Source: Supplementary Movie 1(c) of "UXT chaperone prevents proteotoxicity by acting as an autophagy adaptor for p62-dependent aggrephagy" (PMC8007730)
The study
The authors study UXT, a prefoldin-like chaperone, and p62, a receptor for autophagy of protein aggregates, and test what UXT does in cells and animals under protein-aggregation stress. One model is primary dorsal root ganglion (DRG) neurons from day 13.5 mouse embryos, treated with the proteasome inhibitor MG132.

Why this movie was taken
It goes with time-lapse films of MG132-treated DRG neurons and relates live behaviour to a stain on the same cells. Cells were first filmed live in transmitted light (DIC, grey; labelled 'Live imaging'), then fixed and stained for cleaved caspase-3, a marker of apoptosis (green, overlaid on DIC). Left: wider field; right: enlargement of the red dashed box. The first frame's clock reads 13:00, probably hours:minutes after MG132; the last frame has no clock. The companion films used 2.5 µM MG132 and 20 min intervals; dose and interval are not stated separately for this one, nor is any lentiviral transduction. No scale bar is visible in the frames supplied.

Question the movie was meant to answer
How do the cell bodies look over time under MG132, and which cells, if any, stain for cleaved caspase-3 after fixation?

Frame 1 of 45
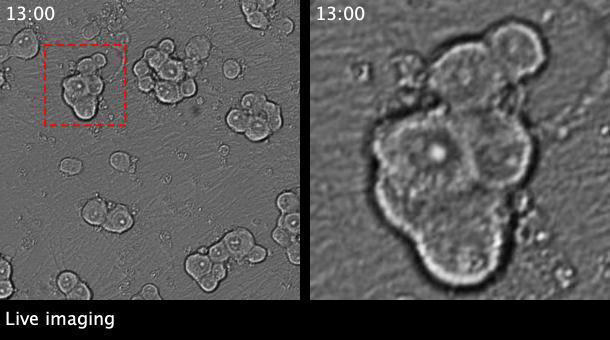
Embryonic sensory neurons from the dorsal root ganglion are facing a block in protein disposal, and at 13:00, probably 13 hours into MG132, most still look structurally intact. These neurons normally support long axons from a rounded cell body whose large nucleus and prominent nucleolus reflect heavy ribosome production. Chaperones keep their proteins folded, proteasomes degrade ubiquitin-tagged ones, and autophagy, through receptors such as p62, clears aggregates. With the proteasome inhibited, ubiquitinated and misfolded proteins should accumulate, shifting the burden to chaperones and autophagy. In other work, prolonged overload leads to mitochondrial cytochrome c release and caspase-3 cleavage, and this film tests which cells reach that point.

The neurons sit singly or in tight clusters, and fine lines across the substrate are probably their axons. In the enlarged cluster of roughly five cell bodies, the largest neuron keeps a clear nuclear area around a compact, refractile nucleolus, and its neighbours have mostly smooth, continuous outlines pressed together. None shows the vigorous blebbing or shrinkage of late apoptosis. Granular fragments beside the cluster may come from cells or neurites lost earlier, perhaps during dissociation. Transmitted light shows neither protein aggregates at the molecular level nor caspase activity, so an intact shape does not exclude early stress signalling.

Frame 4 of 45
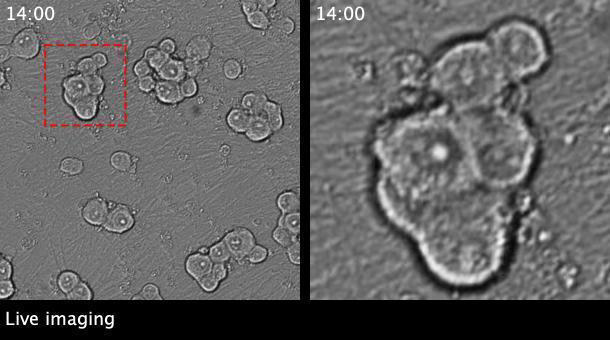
The neurons are holding their structure from 13:00 to 14:00, with no visible step toward death in the enlarged cluster. The largest neuron keeps its compact nucleolus within a clear nuclear area, and its boundaries with its neighbours persist. None of the cell bodies in this group progressively shrinks, swells or blebs. In other cell types, the blebbing and shrinkage that follow strong caspase-3 activation often develop within tens of minutes to a few hours. Sampling every 20 minutes, as the clock shows, should catch much of such a change, so these neurons probably have not entered overt execution.

The stable outlines also suggest that the neurons still control their volume and keep their membranes sealed. Chaperones and autophagy may be buffering the undegraded protein, but the film cannot show this. The granular fragments beside the cluster do not clearly accumulate, which fits older debris better than ongoing shedding.

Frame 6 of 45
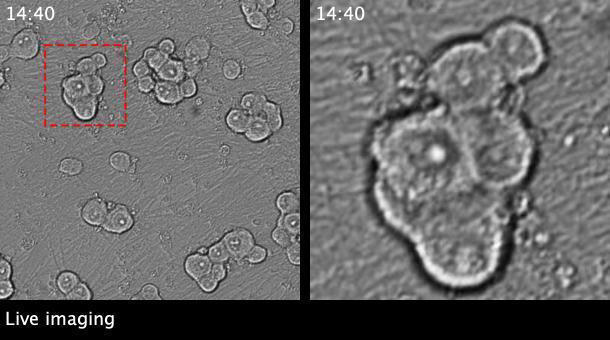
The neurons show no visible step toward death between 14:00 and 14:40. In the enlarged cluster, each cell body keeps its size and its contacts with its neighbours, and none begins sustained blebbing. The slight shift of the group and small changes along its edges are too minor to count as shrinkage or detachment.

The largest neuron still has a bright, compact nucleolus inside a clear nuclear area, with a second, fainter round body beside it, so its nucleus has not visibly condensed or broken up. The fainter body is probably another nucleolus, since immature neurons often have more than one, although a nuclear inclusion cannot be excluded in DIC. In other cells, proteasome inhibition can disturb ribosome processing and nucleolar organisation without dissolving the nucleolus, so this persistence shows structural integrity rather than normal function. The granular cytoplasm beside the nucleus also changes little. Those granules could be organelles or protein-rich inclusions, which DIC cannot tell apart. Protein stress is probably still building beneath this stable exterior, but nothing here shows how close any cell is to activating caspase-3.

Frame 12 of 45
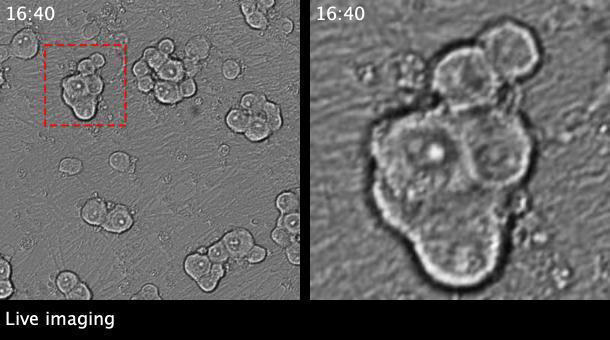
One small neuron in the enlarged cluster has now departed from the group's stability, contracting abruptly and probably beginning to die. This cell, between the outermost small neuron and the large ones, kept a broad body and a visible nucleolus until 15:40. By 16:00 it had pulled in to a smaller, rounder profile with a sharp outline, exposing a clear border with its outer neighbour. It stays compact through 16:40, its nucleolus no longer distinct and its interior uneven. At 16:40 a small neuron wedged between larger ones in a different cluster also starts to draw in its free edge.

A switch within 20 minutes that does not reverse fits early apoptosis, in which cells lose ions and water; in fibroblasts, caspase cleavage of ROCK1 drives the forceful contraction (PMC8087448). Lost adhesion could also round the cell, and rounding alone could move the nucleolus out of focus. There is no obvious blebbing, and caspase-3 is not yet tested.

The largest neuron keeps its nucleolus and outline, so neurons in contact, under the same drug, are not failing in step, perhaps because their capacity to handle undegraded protein differs.

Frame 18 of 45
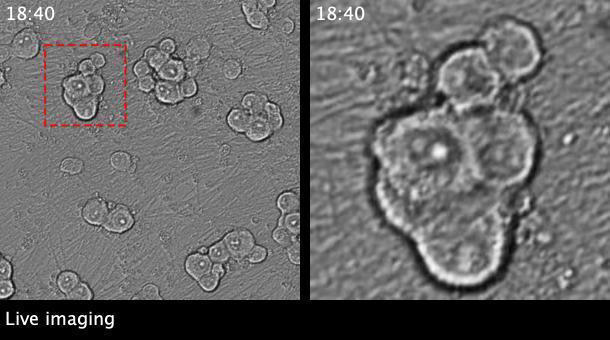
Two more neurons contract between 16:40 and 18:40, so proteasome block is now followed by staggered, cell-by-cell retraction across the field. The small neuron wedged between larger ones in a different cluster, whose edge began to draw in at 16:40, is a compact, refractile body by 17:00. Another, on the rim of a third cluster, pulls in from 18:20. Their neighbours keep their outlines, so each retraction looks like a decision made within one cell.

The first neuron to contract stays rounded, sharply outlined and attached to its outer neighbour, with an uneven interior but no sustained blebbing or break-up, more than two and a half hours later. This pause does not argue for survival: in a companion film of MG132-treated neurons from the same study, contracted cells stayed compact for roughly one and a half to two and a half hours before blebbing. A living cell that lost adhesion or tension remains possible, and only a caspase-3 stain could help separate these.

The largest neuron keeps its nucleolus, clear nuclear area and granular cytoplasm, and its two big neighbours keep their shared borders, probably because their remaining protein-handling capacity still keeps damage below the death threshold.

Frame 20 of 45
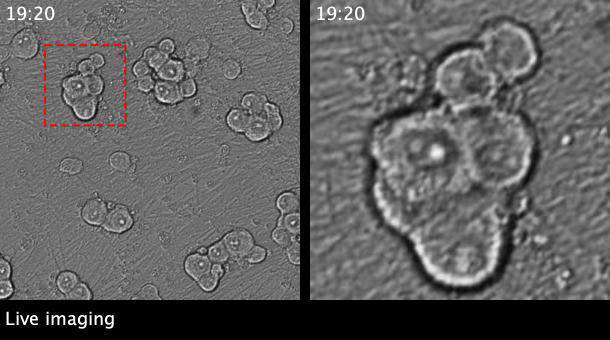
The neurons hold steady from 18:40 to 19:20, with no new contraction, obvious blebbing or break-up. The first small neuron to contract remains rounded and joined to its outer neighbour. The varying texture inside it shows no consistent trend, so it has now held this form for over three hours. The two small neurons in other clusters that contracted later are also still compact. Three cells paused in the same state suggest that contraction leads into a lasting intermediate stage rather than directly into disintegration, although none has yet shown whether that stage ends in death or in survival in a rounded shape.

The largest neuron keeps a clear nuclear area, a bright, compact nucleolus and the fainter round body beside it. Because both bodies stay put, they give no sign of nuclear fragmentation. The large neurons therefore still maintain their volume and nuclear structure, whatever protein load is building up inside them.

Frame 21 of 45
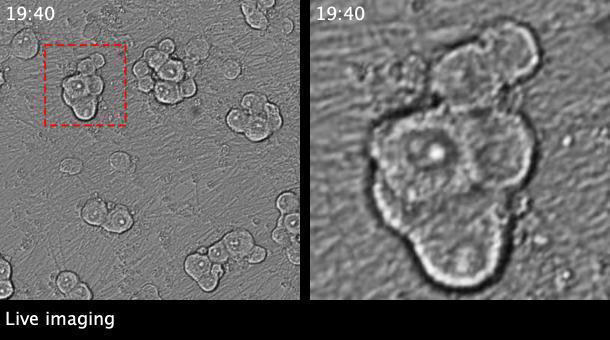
The small neuron that contracted by 16:00 has abruptly left its compact state, probably because its contracted cortex has given way as apoptosis advances. By 19:40, within one 20-minute interval, it has lost its sharp rounded rim and the clear border with its outer neighbour, becoming a slightly broader, lower-contrast body, with a small ring-like bulge in the notch between the two cells. A cell that relaxes and takes up water becomes flatter and optically thinner, so its edge fades in DIC. A leaking membrane would look similar, and DIC alone cannot show which has happened.

Contraction, a pause of over three hours and sudden re-expansion favour death: in the companion MG132 film, contracted neurons also lose their sharp rim within 20 to 40 minutes and then bleb. Re-spreading of a living cell would also flatten the rim; whether it rounds up again, blebs or stays faint should help separate these.

The outer neighbour keeps its free edge, and the largest neuron keeps its nucleolus and clear nucleus, so the change in this interval is confined to one cell.

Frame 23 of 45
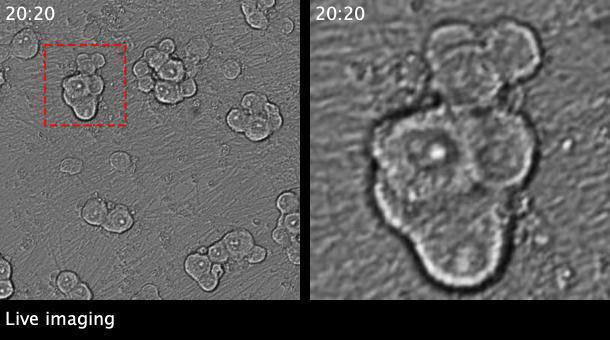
The small neuron that faded at 19:40 now puts out a large membrane bleb, which adds to the case that it is dying by apoptosis. At 20:00 its free edge has broken up and a small bulge shows at the corner facing away from the outer neighbour. By 20:20 a broad, smooth, thin-rimmed lobe spans the whole free side, reaching the notch beside the outer neighbour, with the old edge still traceable as an arc behind it.

Such a large, faint lobe suggests that membrane has lifted off the cortical actin and filled with dilute fluid, so the membrane still holds some pressure and is not widely open. Blebs like this, broad and faint, appear on contracted neurons in the companion MG132 films, where the authors call them apoptotic. Ballooning on the way to secondary necrosis, which in other cells caspase-3 can drive by cleaving gasdermin E (PMC5216131), could look similar without a leakage dye. A living cell spreading, or a bulge from the outer neighbour, is less likely but possible.

The largest neuron keeps its bright nucleolus and outline, so there is no visible spread of damage.

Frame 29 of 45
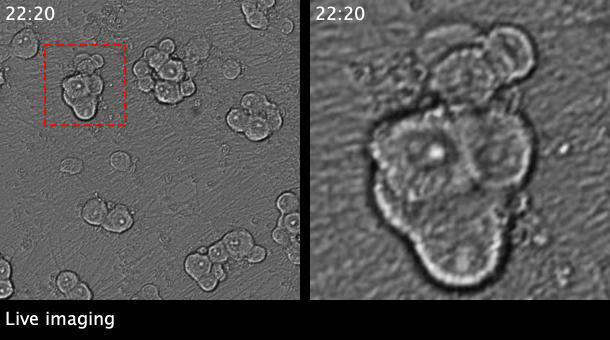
The compact neurons in the other clusters now follow the first one into blebbing, so contraction, a pause of hours and sudden membrane disruption is a shared course. The neuron wedged between larger ones, compact since 17:00, loses its rim at 21:20, buds at 21:40 and carries a rounded lobe by 22:00. The one on the rim of the third cluster breaks up along its free edge by 22:20, about four hours after contracting, with a faint thin ring outside it. Apoptosis reaching the same stage in each is the likeliest reading.

Two further small neurons contract at 22:00 and stay compact at 22:20: the outer neighbour of the ballooned cell, and one in the cluster next to the enlarged one. The second touches no cell seen blebbing, so contact with a failing partner is not needed, though it could contribute for the outer neighbour.

The first cell does not recover. Its balloon persists for two hours, with a rim that holds until 22:00 and dims modestly by 22:20, so it may only then be losing pressure or contents. The largest neuron keeps its bright nucleolus and clear nucleus, and its big neighbours keep their outlines.

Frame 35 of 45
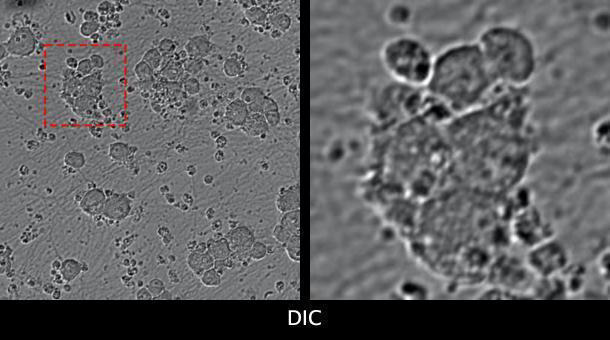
The neurons are now chemically fixed and stopped in place, so this DIC view is a snapshot taken after the 22:20 live frame, with the gap unknown. Fixation crosslinks proteins, and the detergent usually used before antibody staining extracts membrane lipid, so altered texture here cannot be read as a living response. Enough cell positions match for the stain to be assigned to the filmed neurons.

The ballooned small neuron and its outer neighbour remain side by side as compact, smooth-edged bodies, neither broken into fragments. The balloon is gone, which would suit a thin, watery membrane lobe collapsing or being extracted. The granular sphere beside the ballooned neuron lies about where a granular body has sat since 13:00, so it is probably that older body rather than a remnant of the balloon, though a cell that settled later is possible.

The largest neuron keeps a bright spot where its nucleolus lay, but its clear nuclear area is obscured. Granular bodies now stud the large neurons and previously empty substrate; settled debris is likely, though blebs shed after filming are possible. Caspase-3 remains untested.

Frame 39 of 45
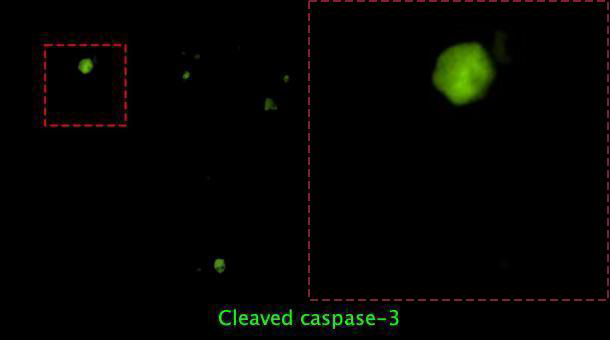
The small neuron that contracted by 16:00 and later ballooned is the one cell in the enlarged cluster that stains strongly for cleaved caspase-3, so apoptosis is now the best reading of its course. Signal fills its whole compact profile, consistent with cleaved caspase-3 spread through cytosol and probably nucleus. Any leakage was therefore incomplete, or at least left much fixable protein behind.

The link repeats elsewhere: the neuron wedged between larger ones and the one on the rim of the third cluster, which also contracted, paused and then blebbed or broke up, are positive too. Signal is strongest in the first cell to fail and weakest in the last, which would suit caspase-3 product building up with time, but three cells and one endpoint stain cannot establish that or say when caspase-3 was cleaved.

The outer neighbour, which contracted by 22:00, shows only a faint patch, and the other late contractor is not clearly positive. They may be at an earlier stage, or may have rounded for another reason. The large neurons and granular sphere show no clear signal, although weak levels could fall below the display threshold. A few smaller spots match no filmed cell body and are probably fragments. Activation is selective, perhaps because neurons differ in how much undegraded protein they tolerate.

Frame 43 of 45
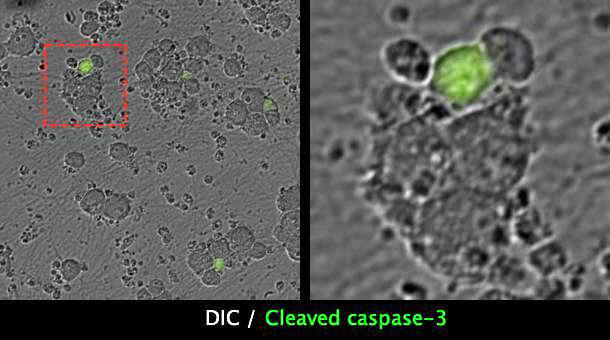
The overlay confirms that cleaved caspase-3 belongs to the small neuron that contracted by 16:00 and later ballooned. The signal fills this one cell body to its edge and stops at its borders with the granular sphere and the outer neighbour. These fixed cells undergo no further change, so the gain is in assigning the stain.

The outer neighbour, curved against the positive cell, shows no clear signal here; the faint patch seen earlier covered only part of it, so its contraction is not established as apoptotic. The granular sphere is also unstained, and as it lies about where a granular body sat from the start, it is probably not a piece of this dying neuron.

In two other clusters, the stain also falls on single small neurons that contracted and then blebbed or broke up, beside large, negative neurons. In the cluster next to the enlarged one, a small positive spot lies against the neuron that contracted at 22:00, whose own rounded body is unstained. Activation therefore appears local to individual cells, perhaps reflecting unequal protein-handling capacity or, in some, lost survival support. Without an untreated comparison, this movie cannot attribute every death to MG132.

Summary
Proteasome inhibition leaves neurons dependent on chaperones and autophagy to contain undegraded protein, and prolonged overload can trigger caspase-3. Neither protein load nor UXT or p62 activity is visible here. At 13:00, probably hours into MG132, the sensory neurons looked intact. Between 15:40 and 16:00 one small neuron in the enlarged cluster contracted into a compact, sharply outlined body, and it held that form until 19:20. By 19:40 its rim had faded, and by 20:20 a thin-walled balloon, best read as a large apoptotic bleb, had lifted from it and lasted to 22:20. Two small neurons in other clusters took the same course: one was compact by 17:00 and disrupted from 21:20, the other contracted from 18:20 and broke up by 22:20. The outer neighbour and one more small neuron contracted at 22:00. The large neurons kept their outlines throughout, and the largest kept its prominent nucleolus. After fixation, the three neurons that had gone beyond contraction to blebbing or rim break-up stained for cleaved caspase-3, while their large neighbours showed no clear signal. Neurons in contact, under the same drug, did not fail together.

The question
The movie answers for three neurons. In the enlarged cluster, the cell that contracted by 16:00 (frame 10), faded at 19:40 (frame 21) and ballooned by 20:20 (frame 23) is the strongly positive one (frames 39 and 43). In two other clusters, the neurons that contracted at frames 12–13 and 17–18 and disrupted at frames 26–28 and 28–29 are positive too. The large neurons lack clear signal, and the two that contracted only at frame 28 are not clearly positive; the outer neighbour's faint patch is inconclusive. Other small spots match no filmed cell body. Staining cannot date caspase activation, the gap before fixation is unknown, and altered texture after fixation is not a living response. Whether leakage (secondary necrosis) followed blebbing is not shown. Without untreated controls, the deaths cannot be attributed to MG132.

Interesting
First, all three dying neurons paused for roughly four hours between contraction and membrane disruption; in the companion MG132 film several cells paused only about one and a half to two and a half hours. This could mean slow or incomplete caspase activity, or early adhesion loss followed by later apoptosis. The sequence is clear, but its cause is uncertain. A live caspase-3 reporter with a membrane-impermeant dye, with and without caspase inhibition or gasdermin E loss, would separate these.

Second, the dying neurons were already among the smaller cell bodies at 13:00, so their size is not simply a result of shrinkage. Small neuronal subtypes, immature cells or glia may be more vulnerable. Confidence is low with so few cells. Measuring size before treatment and staining for neuronal subtype and glial markers in many cells would test it.

Third, the two neurons that contracted at 22:00 lack clear caspase staining, although three earlier contractors that went on to bleb or break up are positive. Detectable cleavage may come late, near blebbing, or rounding may not always lead to death; confidence is low. One of the two touched no cell seen blebbing, which weakens the idea that a failing neighbour is needed. Fixing cells at set times after contraction would test this.

